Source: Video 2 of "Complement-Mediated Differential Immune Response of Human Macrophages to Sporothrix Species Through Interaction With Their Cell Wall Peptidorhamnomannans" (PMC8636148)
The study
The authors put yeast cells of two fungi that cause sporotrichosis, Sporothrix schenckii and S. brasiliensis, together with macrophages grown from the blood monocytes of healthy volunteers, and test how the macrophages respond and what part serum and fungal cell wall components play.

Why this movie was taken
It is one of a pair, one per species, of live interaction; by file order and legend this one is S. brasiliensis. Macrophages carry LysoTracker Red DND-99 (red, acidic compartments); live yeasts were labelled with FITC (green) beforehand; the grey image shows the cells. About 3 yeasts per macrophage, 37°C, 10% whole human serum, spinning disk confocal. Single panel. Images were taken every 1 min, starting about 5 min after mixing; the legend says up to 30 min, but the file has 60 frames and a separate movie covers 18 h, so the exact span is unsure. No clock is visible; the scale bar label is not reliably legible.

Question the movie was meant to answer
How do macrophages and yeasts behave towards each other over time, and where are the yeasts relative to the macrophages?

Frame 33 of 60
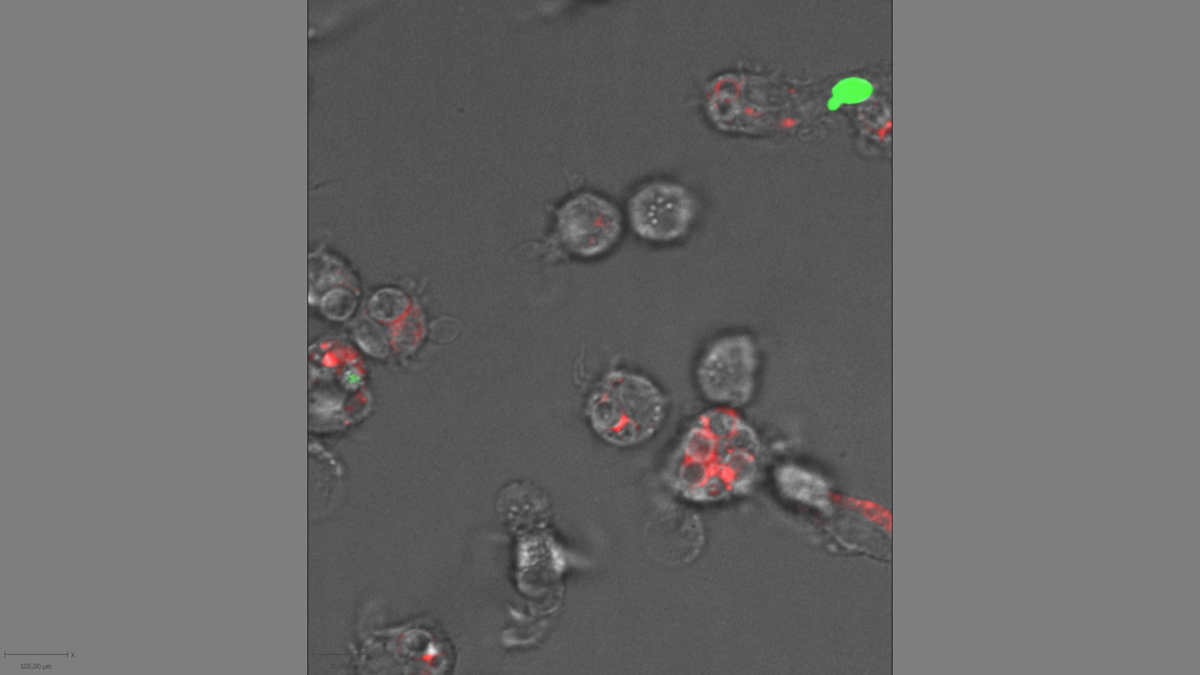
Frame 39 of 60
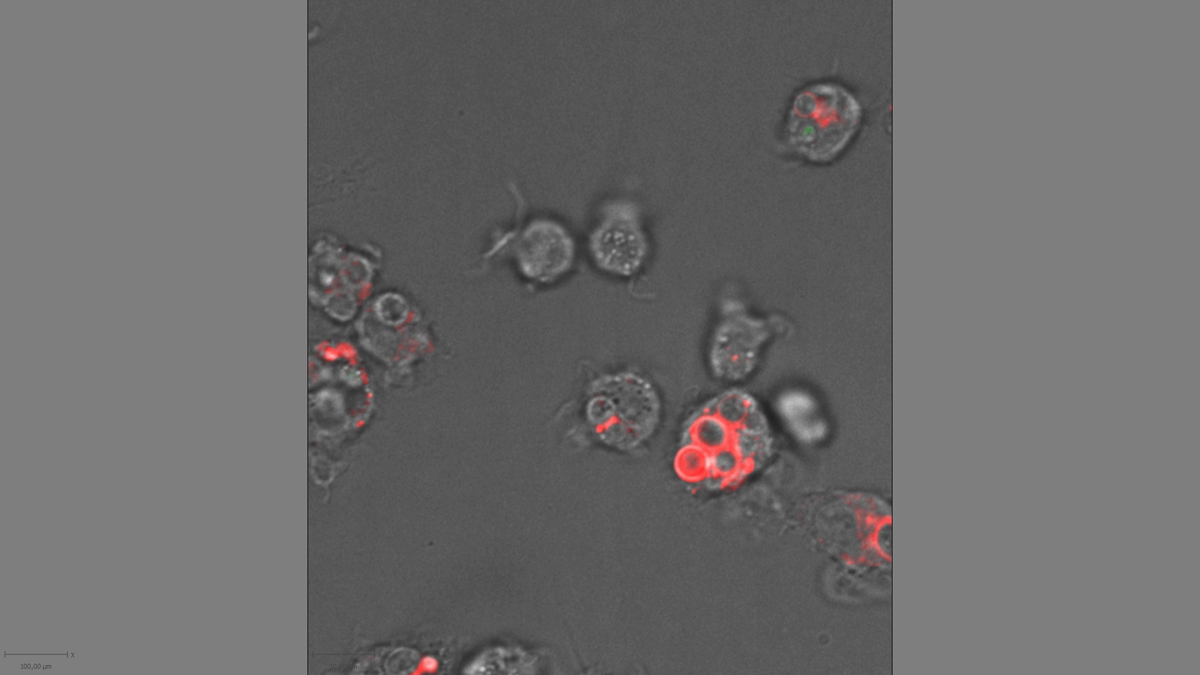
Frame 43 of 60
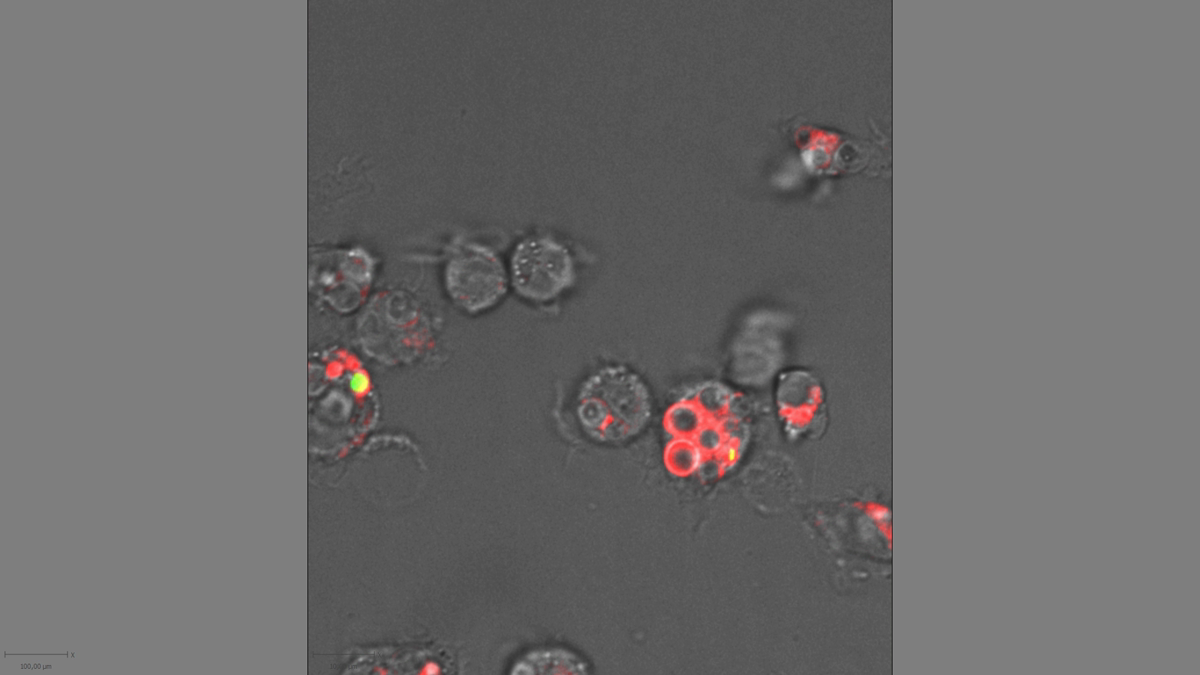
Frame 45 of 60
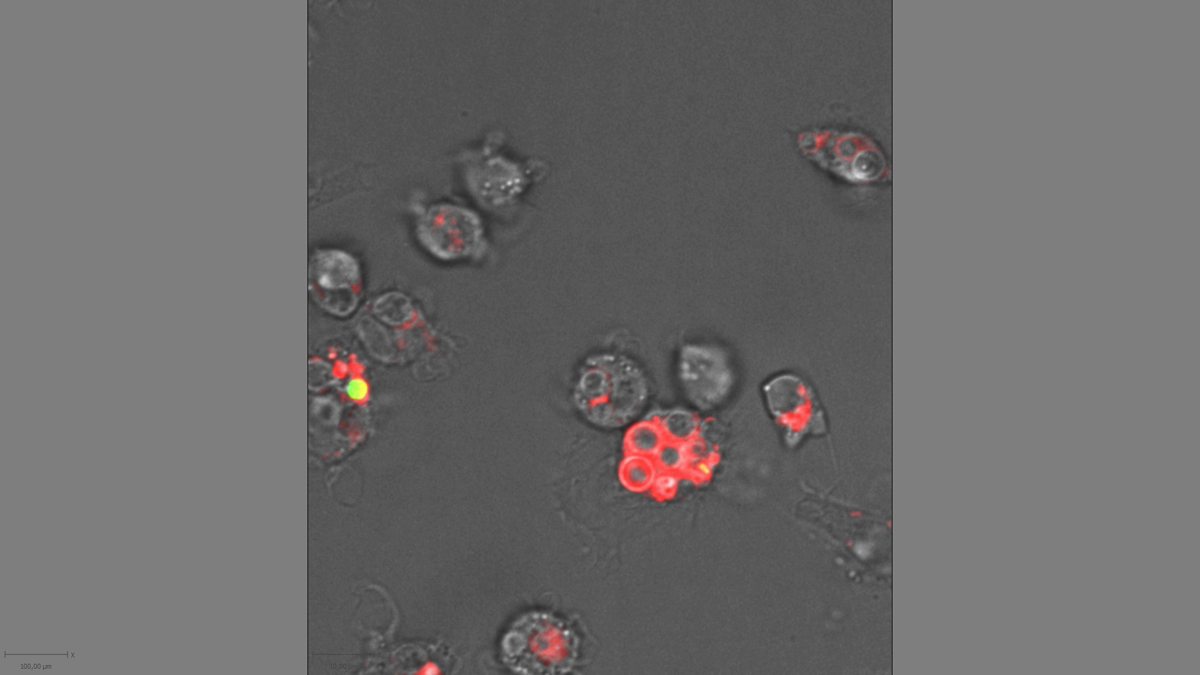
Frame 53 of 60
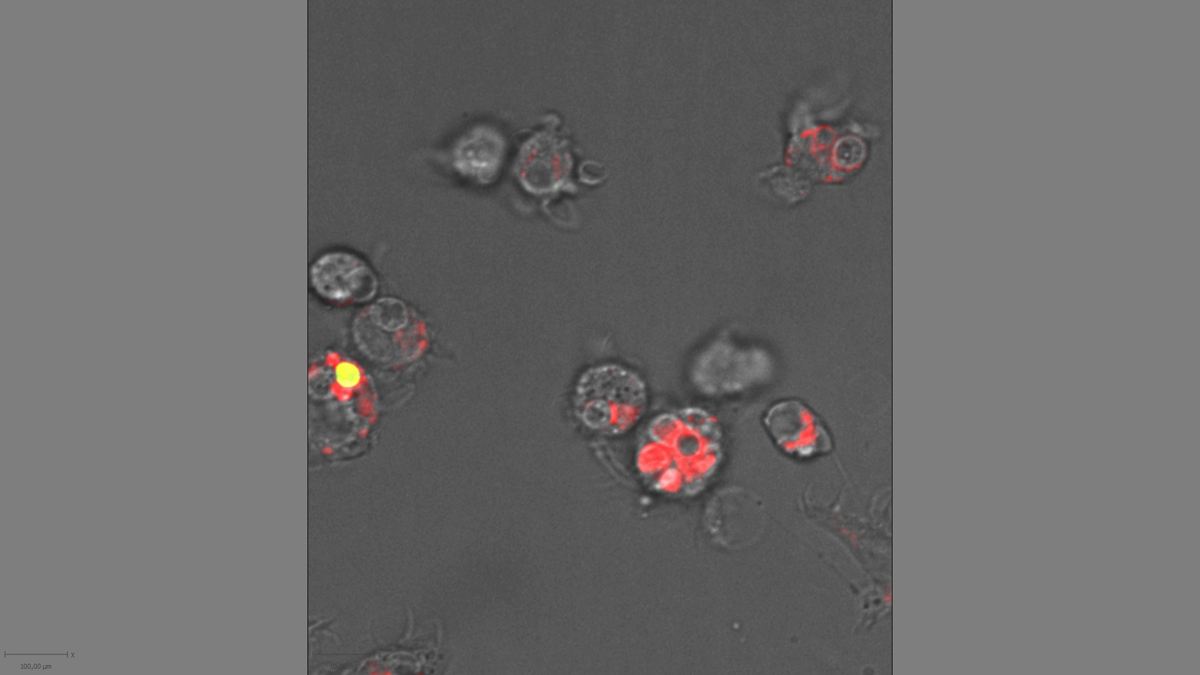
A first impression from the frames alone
FITC-filled yeasts take on LysoTracker signal only after capture and keep bright FITC. Seen: the filled budding yeast has almost no LysoTracker at frames 28-33, and what remains in view is double-positive by frame 36. The left-hand filled yeast is mainly FITC at frames 22-26, then becomes evenly double-positive from about frame 51 to 60. Equally bright FITC without LysoTracker earlier argues against simple bleed-through. Known: FITC is quenched at low pH and LysoTracker accumulates where it is acidic, so both being bright is unexpected. Inference: these may be damaged or dead yeasts that let the dye in inside an acidic compartment, with saturation hiding any quenching. The two yeasts differ greatly in timing.

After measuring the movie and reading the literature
Dye-filled yeasts turn red only with macrophages
Some fungal cells that had let the green label into their interior, and so may already have been dead, also filled with a red acid-seeking dye once a macrophage had them, and in some macrophages they later lost the red again.

What is untested comes first: no viability dye, z-stack or unclipped channel exists, so whether these yeasts were dead cannot be shown.

Most yeasts here carry FITC as a thin wall ring; a few are green throughout. The first reader noticed two filled yeasts that became red as well after a macrophage had them. Both hold up. The upper one has almost no red in frames 28-33, 80 grey levels in frame 34 and 165 or more from frame 35. The left one starts without red, shows a yellow rim in frames 19-24, leaves focus, then reddens in its core from frame 41 to about 50. Part of its apparent slowness is focus.

Video 3, the same fungus, repeats this. Close to acidic macrophage signal, 221 of 237 filled blob-frames are red. Far from it, 59 of 1,445 are, and all 59 lie in or on macrophage clusters. These are not independent cells. Not every captured filled yeast turns red: only 42 of 167 at intermediate distance do. Green and yellow filled yeasts in the same frames rule out bleed-through and gain changes.

Red can be lost. In three clusters examined it collapsed at different times, over one or two 2-minute frames, with a remnant in one and a partial rebound in another. In the clearest case, yellow yeasts turn green while those of the next macrophage stay yellow.

The best explanation is that filled yeasts were already leaky when labelled, so that their interior follows the acidity of the phagosome. One free filled yeast failed to grow while the ring-labelled cell touching it germinated. Against a clean division, two unfilled yeasts in the strongly acidic macrophage of the main movie also show interior red at times, while the central one stays dark. Focus or dye entry during the movie could explain them.

The surprise about bright FITC in acid does not stand: green is clipped, so quenching would be hidden. Green recovered cleanly on loss of red in one of three events, so quenching is only suggested.

The source paper uses the movies to show uptake and filamentation. The text read and Figures 1-3 do not report double-positive yeasts. With the same labelling recipe, LysoTracker is known to stay around live C. albicans but to penetrate killed cells, and its entry has served as a death marker. What is left is a Sporothrix example, a caution that a nominally live preparation may contain leaky cells, and a lead on timing the loss of acidity in macrophages.

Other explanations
1) FITC bleed-through: <2%. Equally clipped green yeasts have red near 0, and yellow ones revert to green.
2) Gain or display change: <2%. Yellow and green filled yeasts coexist in single frames and clusters change at different times.
3) Acidic signal above or below the yeast in z, or a phagosome rim: about 10%. Fits the early rim and possibly the fluctuating interiors of unfilled yeasts. Fits less well the core as red as the rim in frames 43-60, and crisp yellow yeasts with little red around them.
4) Yeasts alive when labelled and made leaky by the macrophage: about 13%. Against: these two were green-filled before any red. For: two unfilled yeasts gained interior red.
5) Live filled yeasts with acidic vacuoles: about 3%. Free filled yeasts are not red.
For the loss of red, host death, phagosome damage and movement out of focus were not separated.

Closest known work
PMC4324242 (opened), nearest: C. albicans, same FITC recipe and 1 µM LysoTracker Red. The dye stays peripheral to live cells but penetrates killed cells; FITC was used to calculate phagosome pH. Differs in fungus, macrophage, and deliberate killing.
PMC11482207 (opened): LysoTracker entry into C. albicans in macrophages as a proxy for death, with growth arrest and GFP loss; death happens inside there.
PMC4006850 (opened): heat-killed C. glabrata in acidified phagosomes, viable mostly not; compartment acidity, not dye entry.
PMC9589029, PMC10849972 (searched passages only): same assay style; dye entry not seen there.
PMC6134096 (search listing only): hyphal growth damages and alkalinises phagosomes, a lead for the loss of red.
A Sporothrix search returned only the source paper for this genus.
Left as new: the Sporothrix example, in a nominally live preparation, with reversal seen in three clusters.

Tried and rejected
Rejected: bleed-through, gain change, chance overlap. FITC quenching in single yeasts not measurable because green is clipped. An apparent hypha from a filled yeast came from its ring-labelled neighbour. Growth tracking worked for two of four free filled cells (519-674 px over frames 22-91; 478-549 px over 61-91), failed or was patchy for two. My earlier wording that three macrophages each lose red within one 2-min interval was too strong: one took two intervals, one kept a remnant and one partly rebounded. My earlier claim that unfilled yeasts keep dark interiors was also too broad.

